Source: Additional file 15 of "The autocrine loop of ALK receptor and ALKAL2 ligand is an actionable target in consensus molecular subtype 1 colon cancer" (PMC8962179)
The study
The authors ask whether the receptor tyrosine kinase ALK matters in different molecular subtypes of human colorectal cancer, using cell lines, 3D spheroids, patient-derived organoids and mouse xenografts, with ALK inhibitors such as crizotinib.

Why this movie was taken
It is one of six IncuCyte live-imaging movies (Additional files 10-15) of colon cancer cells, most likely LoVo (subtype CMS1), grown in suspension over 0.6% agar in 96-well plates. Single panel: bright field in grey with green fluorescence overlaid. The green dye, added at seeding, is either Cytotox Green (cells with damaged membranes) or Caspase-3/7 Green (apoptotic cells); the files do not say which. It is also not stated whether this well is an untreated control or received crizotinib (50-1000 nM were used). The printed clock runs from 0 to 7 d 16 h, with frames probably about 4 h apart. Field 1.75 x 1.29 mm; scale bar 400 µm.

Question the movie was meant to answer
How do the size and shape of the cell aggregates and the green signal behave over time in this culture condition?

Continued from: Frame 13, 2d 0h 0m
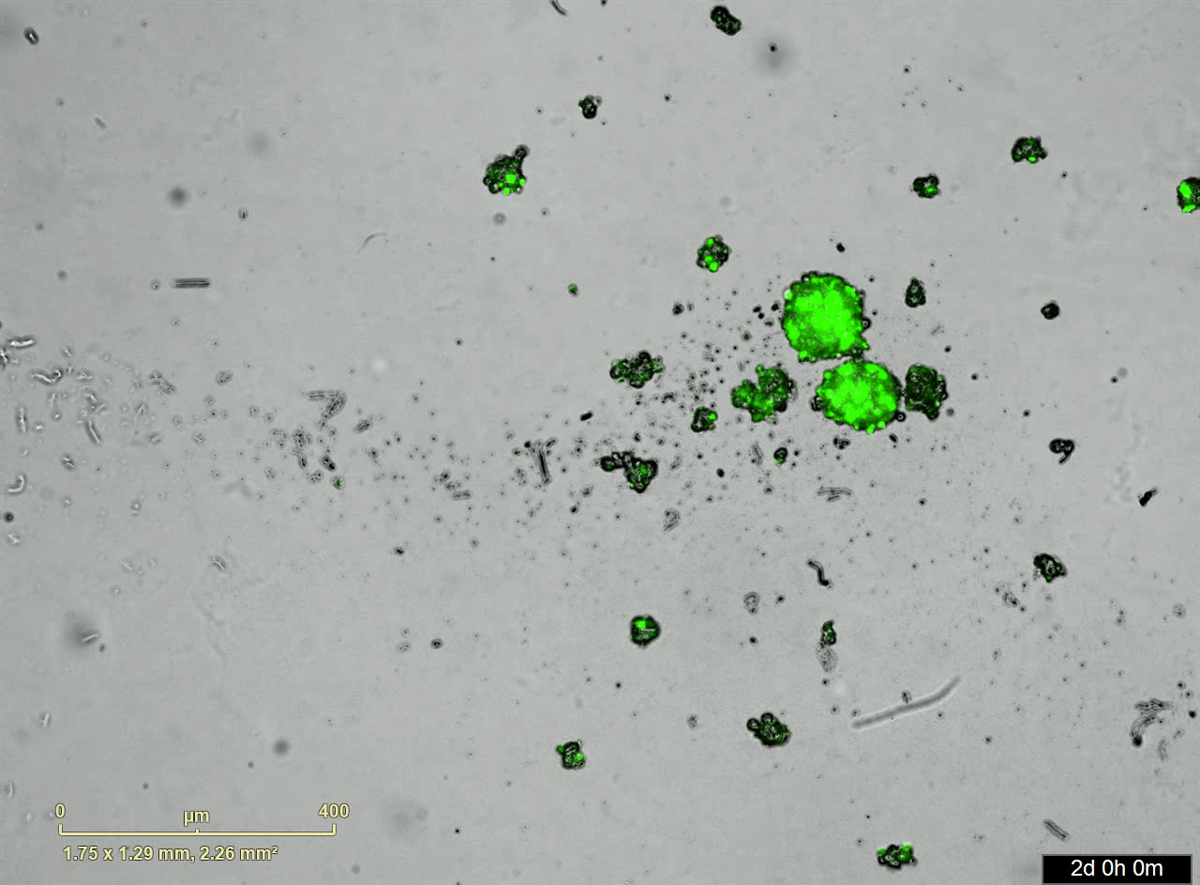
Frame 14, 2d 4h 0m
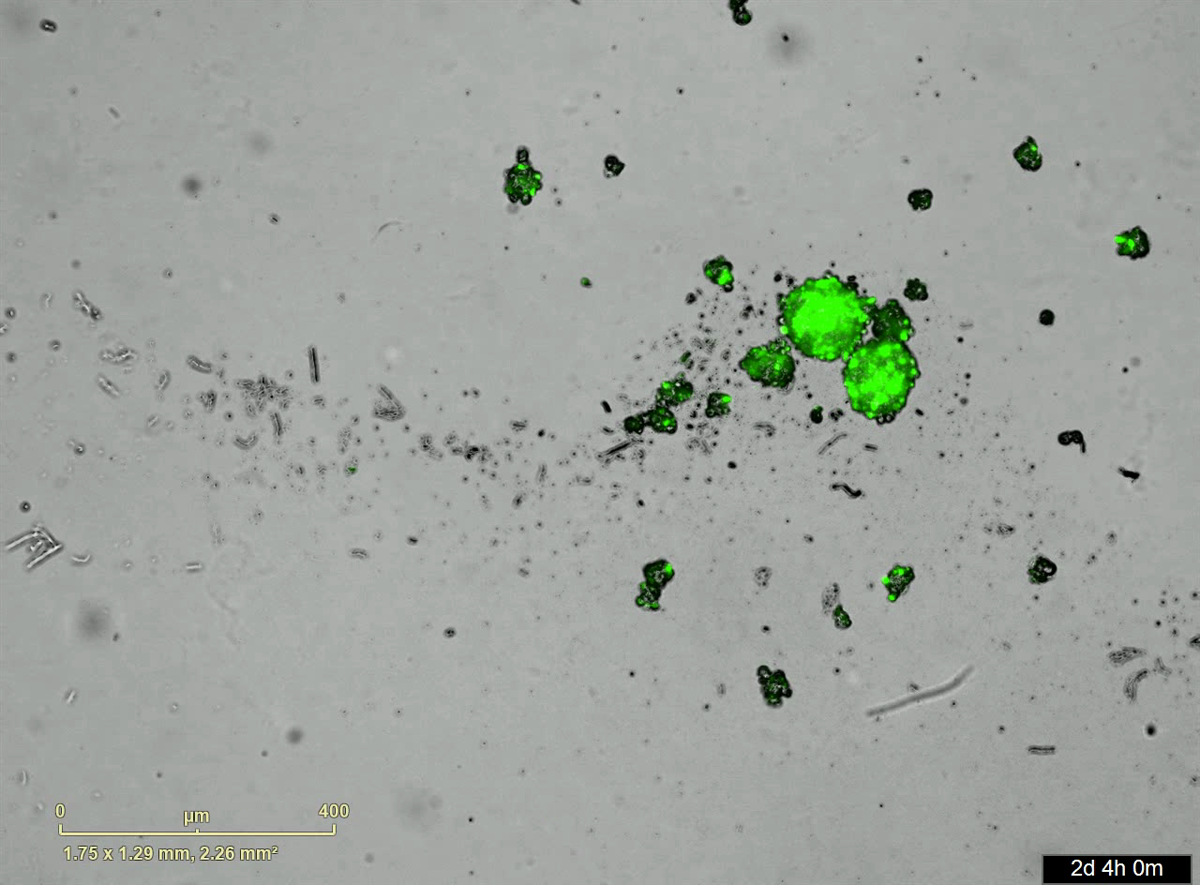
The elongated aggregate and the armed cluster now seem to be stuck together, not just touching. The elongated body turns about a quarter circle, and the cluster stays at the same end, swinging into the cleft beside the bean-shaped body. Rolling as a pair fits adhesive contacts, though independent drift is possible. The three bodies now form a packed trio with separate outlines, so cadherin contacts may be forming without the tissue flow needed for fusion.

The former three-cluster chain rounds up further, closes its notch and comes almost against the bean-shaped body, so its cells probably still generate cortical tension. Passive inward drift continues: the necked pair meets another cluster about 140 µm away, making a three-lobed chain, and two outlying clusters have probably joined.

Neither large body grows. The bean-shaped one's dye signal is more solid centrally, consistent with further death or overlapping labelled cells, while the elongated one keeps some unlabelled rim cells.

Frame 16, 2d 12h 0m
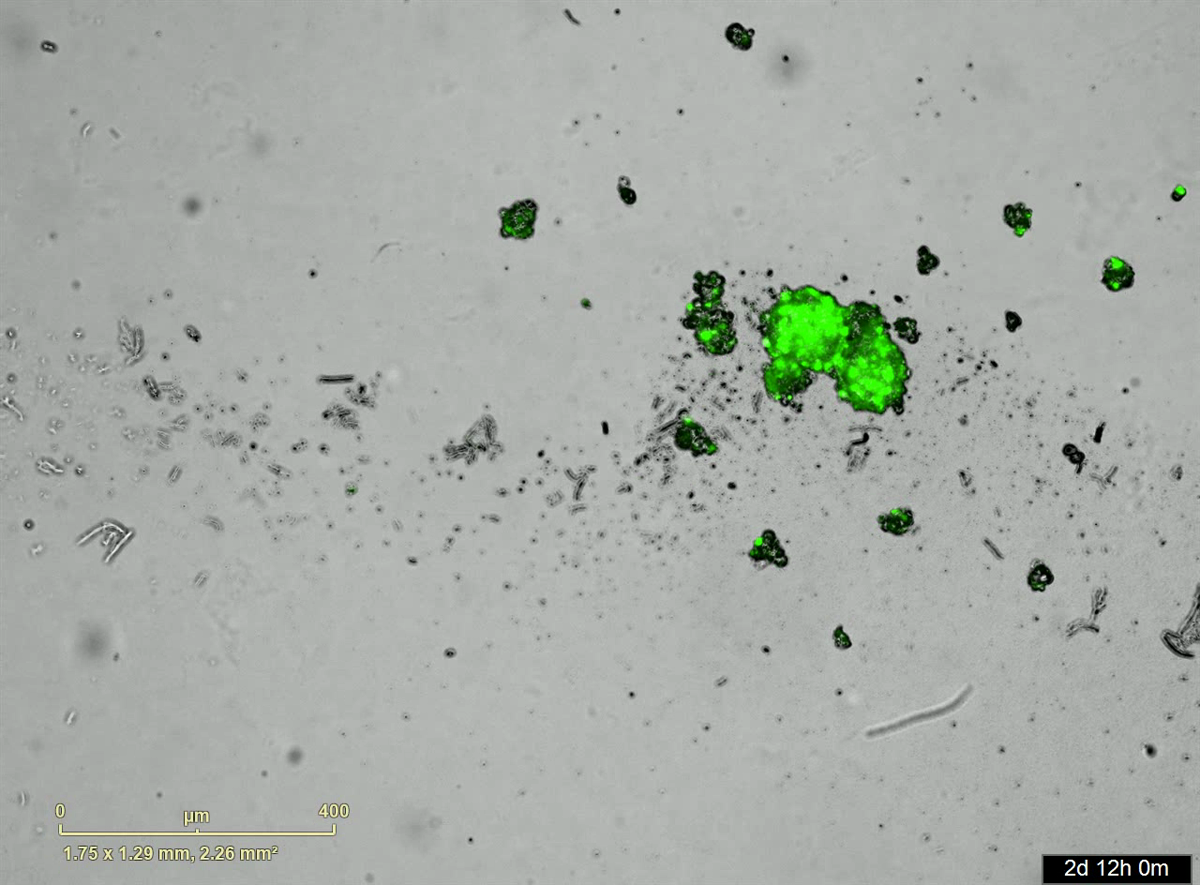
The packed trio is now fusing. The direct contact between the bean-shaped and elongated bodies, almost a point at 2d 4h, is already broader by 2d 8h and about 50 µm wide at 2d 12h. The armed cluster fills the rest of their cleft and shares a nearly continuous edge with the elongated body, so the whole join spans about 100 µm. Spreading cadherin junctions and cortical tension, probably from surviving cells, would widen the seam this way, so my doubt that such dye-rich bodies could fuse was too strong.

The former chain attaches to the bean-shaped body by 2d 8h, and the four-body group narrows from about 260 to 215 µm across. Much of that is approach, and a deep notch remains. Dimmer regions still mark the two added clusters, so cells have not obviously mixed.

The three-lobed chain folds up, then probably joins two neighbours into a knobbly column. Farther out, one cluster pulls in its projecting cells, shortening from about 80 to 60 µm, so some cells remain contractile. The fused bodies stay strongly dye-positive, without clear new death or growth.

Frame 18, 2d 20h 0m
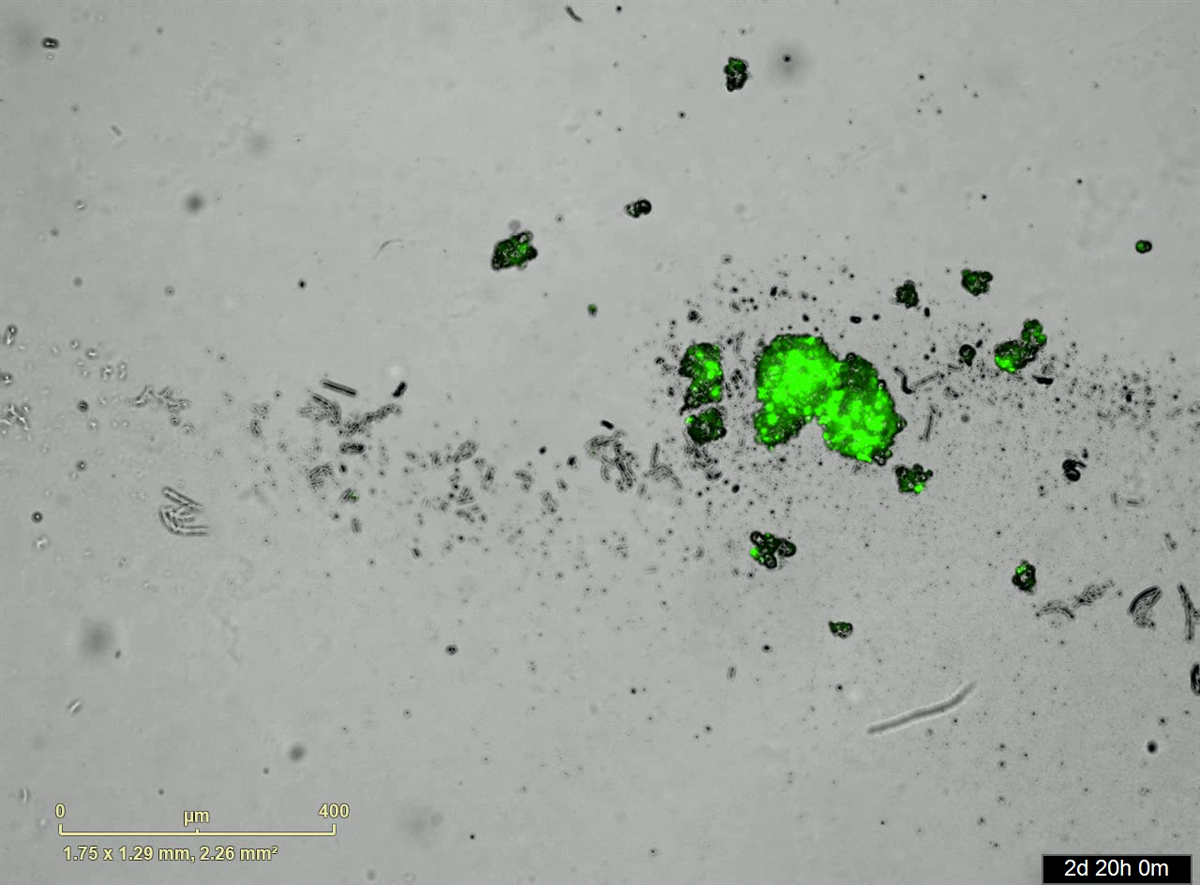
The four-body group now holds together as one object but barely rounds up further. It drifts about 70 µm without losing a member and still spans about 210 µm, while the elongated lobe swings out by 2d 16h and back by 2d 20h. Its adhesion is evidently stronger than its ability to reshape. Locally, the former chain's seam with the bean-shaped body becomes less distinct, probably as surviving cells spread their junctions, though the deep notch persists.

The former chain shows broader dye signal, suggesting that death is rising in this recent arrival, although rotation contributes; the armed cluster's lobe remains dimmer.

Capture continues at the periphery. A small cluster beside the elongated body is no longer distinct by 2d 16h, probably absorbed or hidden. A dye-positive dumbbell appears by 2d 16h, either one cluster unfolding or a newcomer joining, and shortens by 2d 20h. The knobbly column thickens and shortens from about 125 to 100 µm, yet another small cluster stays loosely lobed, so compaction varies between clusters.

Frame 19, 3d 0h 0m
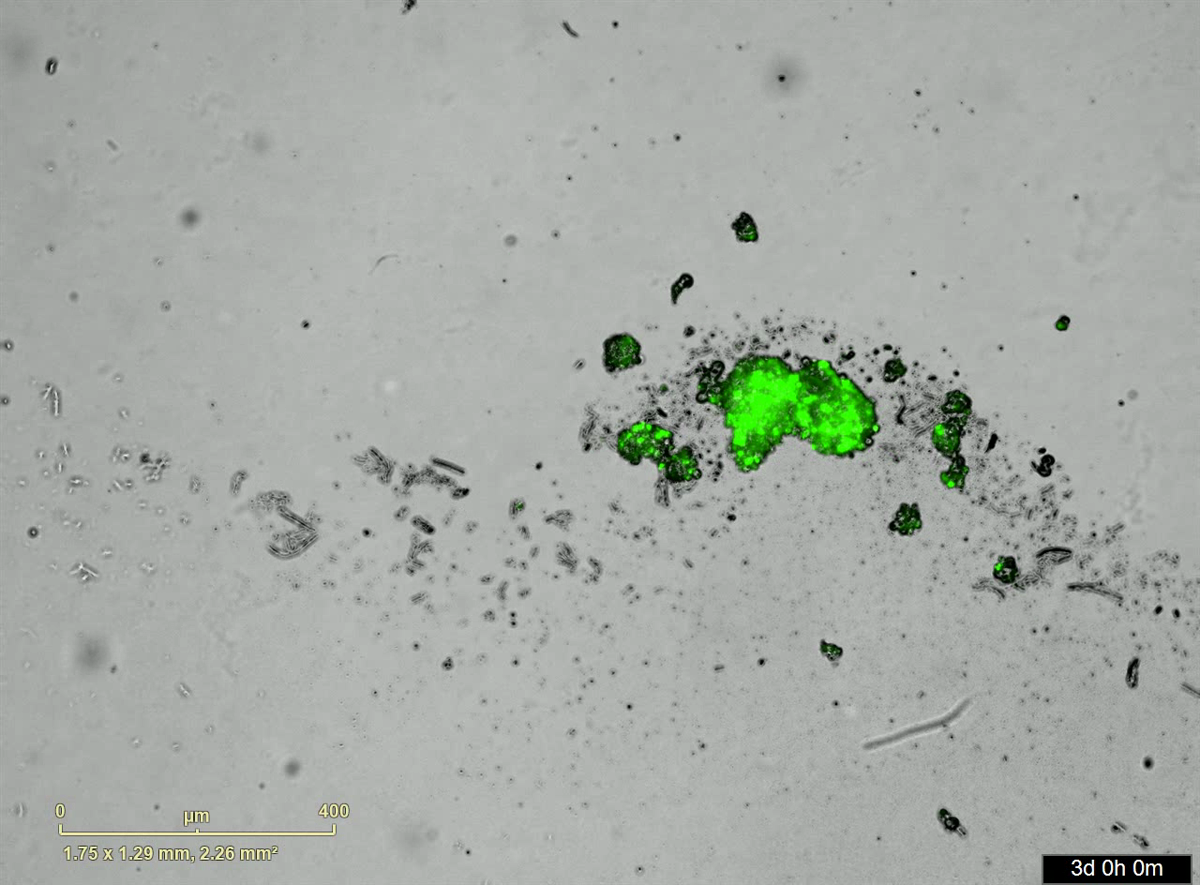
The fused group keeps remodelling along its seams. The boundary between the former chain and the bean-shaped body has almost disappeared into a common outline, and the deep notch is shallower and wider. Surviving cells are probably still spreading their junctions, although part of the opening comes from the elongated lobe swinging outward again. A cleft on the opposite edge shows that rounding is incomplete, and the group, about 225 µm across, has not clearly grown.

Dye now extends farther into the former chain and armed cluster, consistent with death reaching these later arrivals, though turning contributes.

Passive inward drift brings more partners. A loose, mostly unlabelled cluster now touches the bean-shaped body, though its origin is unclear, and the dumbbell appears to have joined a neighbour in a three-lobed chain. The column has swung away and met the small, dimmer cluster that lay just beyond its end at 2d 20h; the two now share only a narrow neck, so they have touched or stuck without merging. One outlying cluster, by contrast, rounds up from about 65 to 55 µm, so it probably retains contractile tension.

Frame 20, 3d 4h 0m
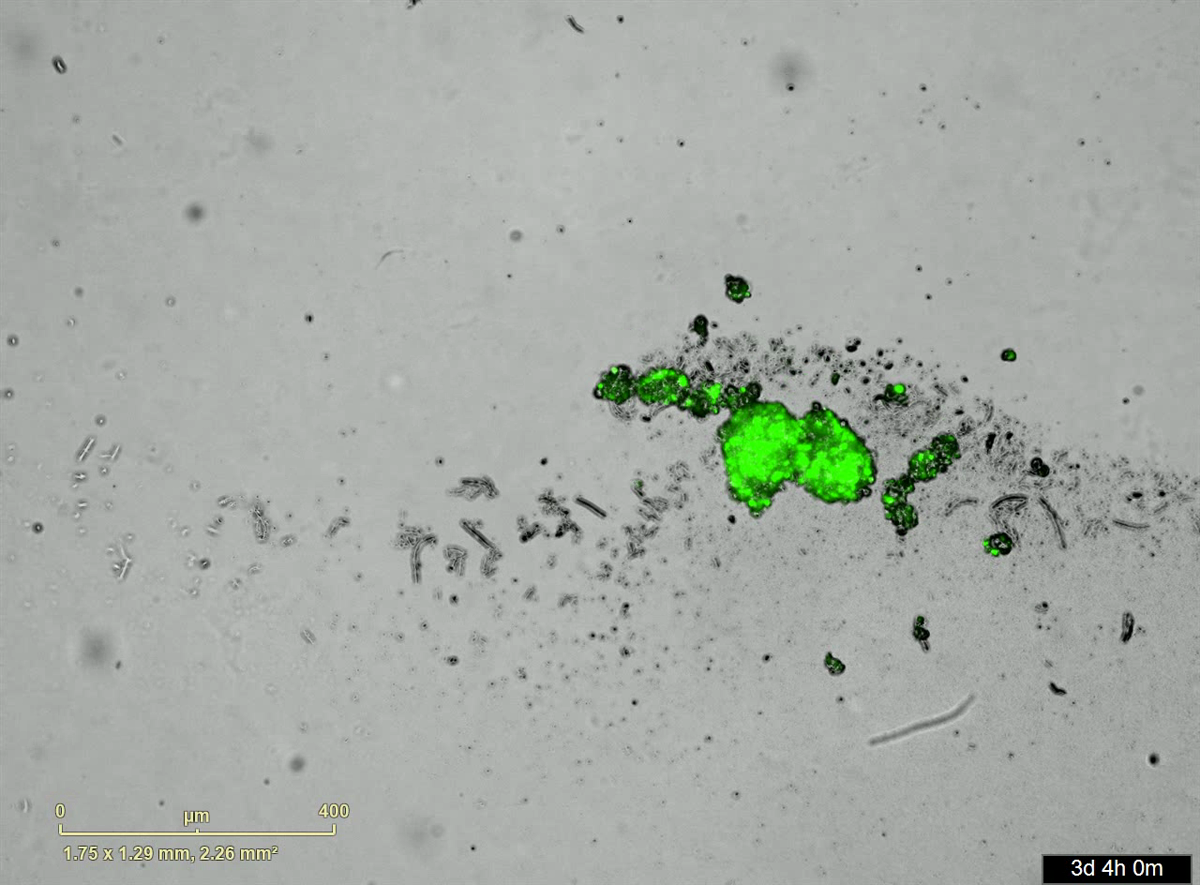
Capture dominates again: separate clusters now line up as a string beside the fused group, held by narrow contacts that have not yet widened into seams. The column and the cluster it has just met swing round and lie between the round outlying cluster, which drifts in about 50 µm, and the loose cluster on the bean-shaped body, making a four-part chain roughly 240 µm long. On the other side the three-lobed chain swings inward and appears to join a small cluster that lay just apart, narrowing its gap to the group from about 80 to 15 µm. These are whole-body movements, still best explained by passive drift into the low point.

The fused group moves about 70 µm as one unit. The join between its two lobes looks somewhat broader, but the elongated lobe has swung back in and the lobes stay distinct, so this is not clear fusion. It does not grow, and dye remains nearly confluent; dead cells probably limit further rounding. Brighter dye spots on several small clusters suggest more death there, though rotation could expose them. Their unlabelled rim cells remain the likeliest source of new junctions.

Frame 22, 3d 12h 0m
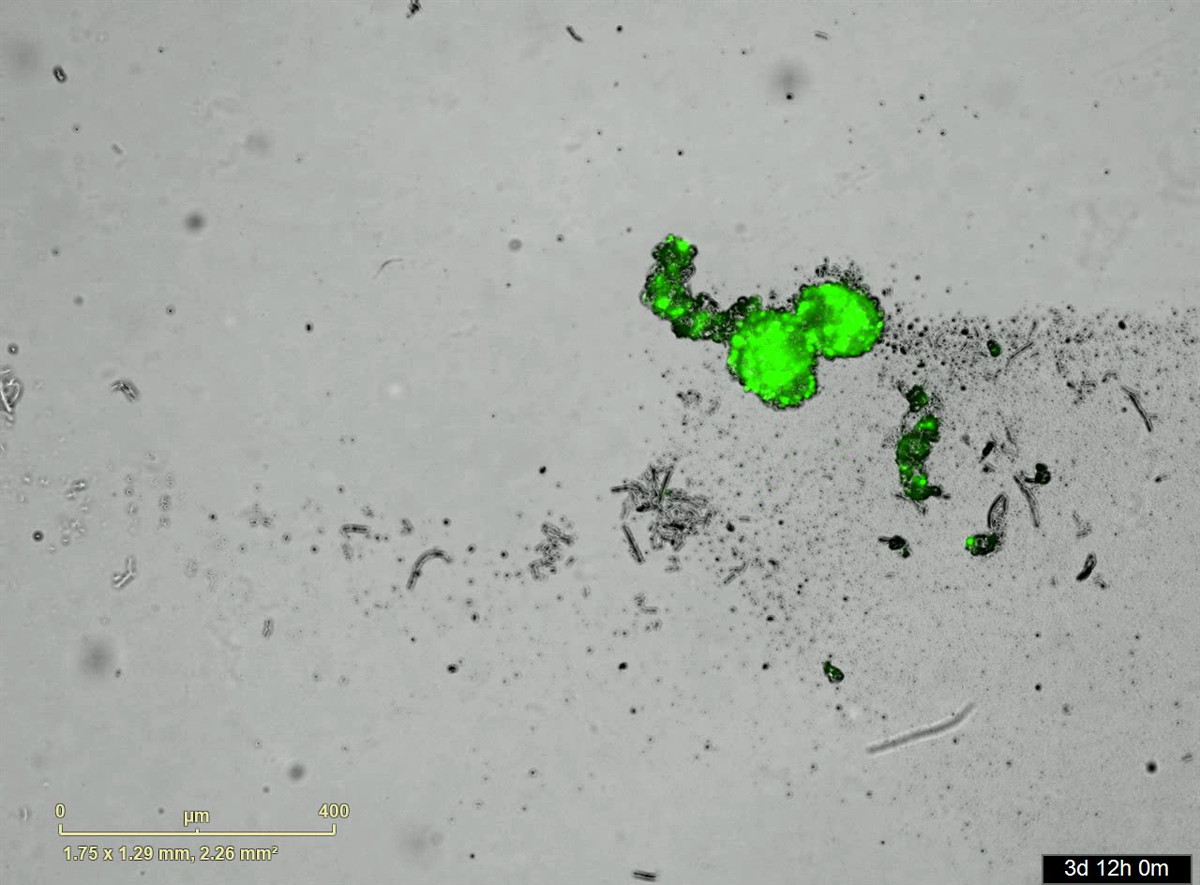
The fused group now tows its captured clusters, a sign that these contacts are true adhesions. Almost entirely after 3d 8h it moves about 165 µm, and the string of clusters follows without breaking, bending into a curved arm. The arm thickens and its clefts blur, so surviving cells may be spreading junctions, although folding also shortens it. Two small clusters in its path are no longer distinct, either captured or hidden.

The three-lobed chain is left behind: it straightens and its gap to the group widens from about 15 to 125 µm, so nearness alone did not make an attachment. A separate small cluster meets its end by 3d 12h and lines up as a new tip, so the chain is still gaining members. Inert debris also gathers while the group moves another way, supporting passive transport but weakening my idea of one fixed low point.

The elongated lobe swings outward and its waist looks narrower, so fusion remains incomplete, partly because of the changed view. The group does not clearly grow. Dye broadens in the arm and the detached chain by 3d 12h, suggesting further death, though rotation contributes.

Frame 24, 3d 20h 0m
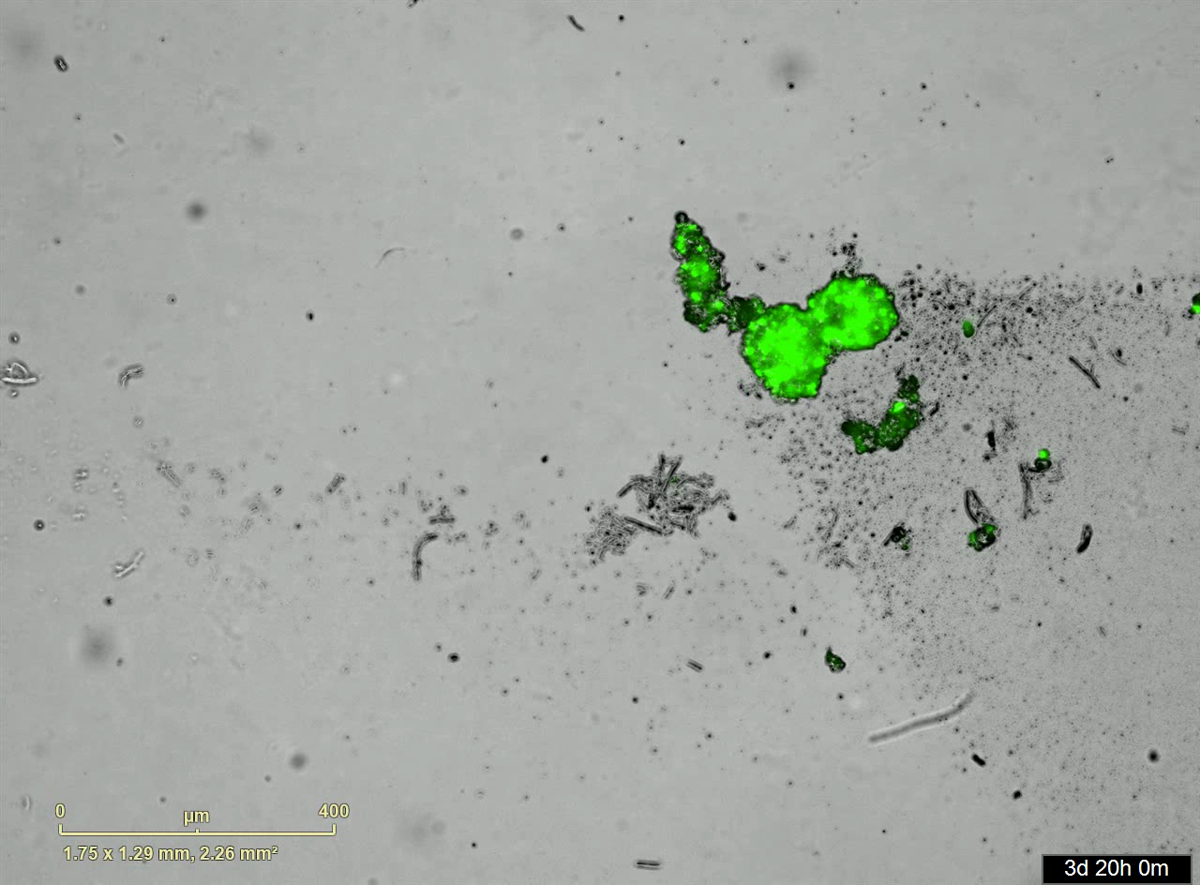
The chain left behind earlier now folds while being carried back toward the fused group. Its far end swings round by 3d 16h, and by 3d 20h it is bent into an L and spans about 135 instead of 170 µm. The gap to the group narrows only to roughly 60 µm. A lone dye-positive body and fine debris shift in much the same direction, so passive transport fits. Folding could follow from that drift, but contacts between its lobes hold, and its upper clump is less clearly set apart.

The captured arm draws in by 3d 16h, then straightens by 3d 20h. It pivots on a still narrow, dimmer neck, so its cells adhere without fusing smoothly into the group. The two main lobes look rounder but keep their waist, and neither clearly grows.

The chain dims again, weakening my earlier reading that its broader signal meant more death. More convincingly, a small, mostly unlabelled cluster gains a persistent bright spot by 3d 16h, probably a newly dying cell, though it could have turned into view.

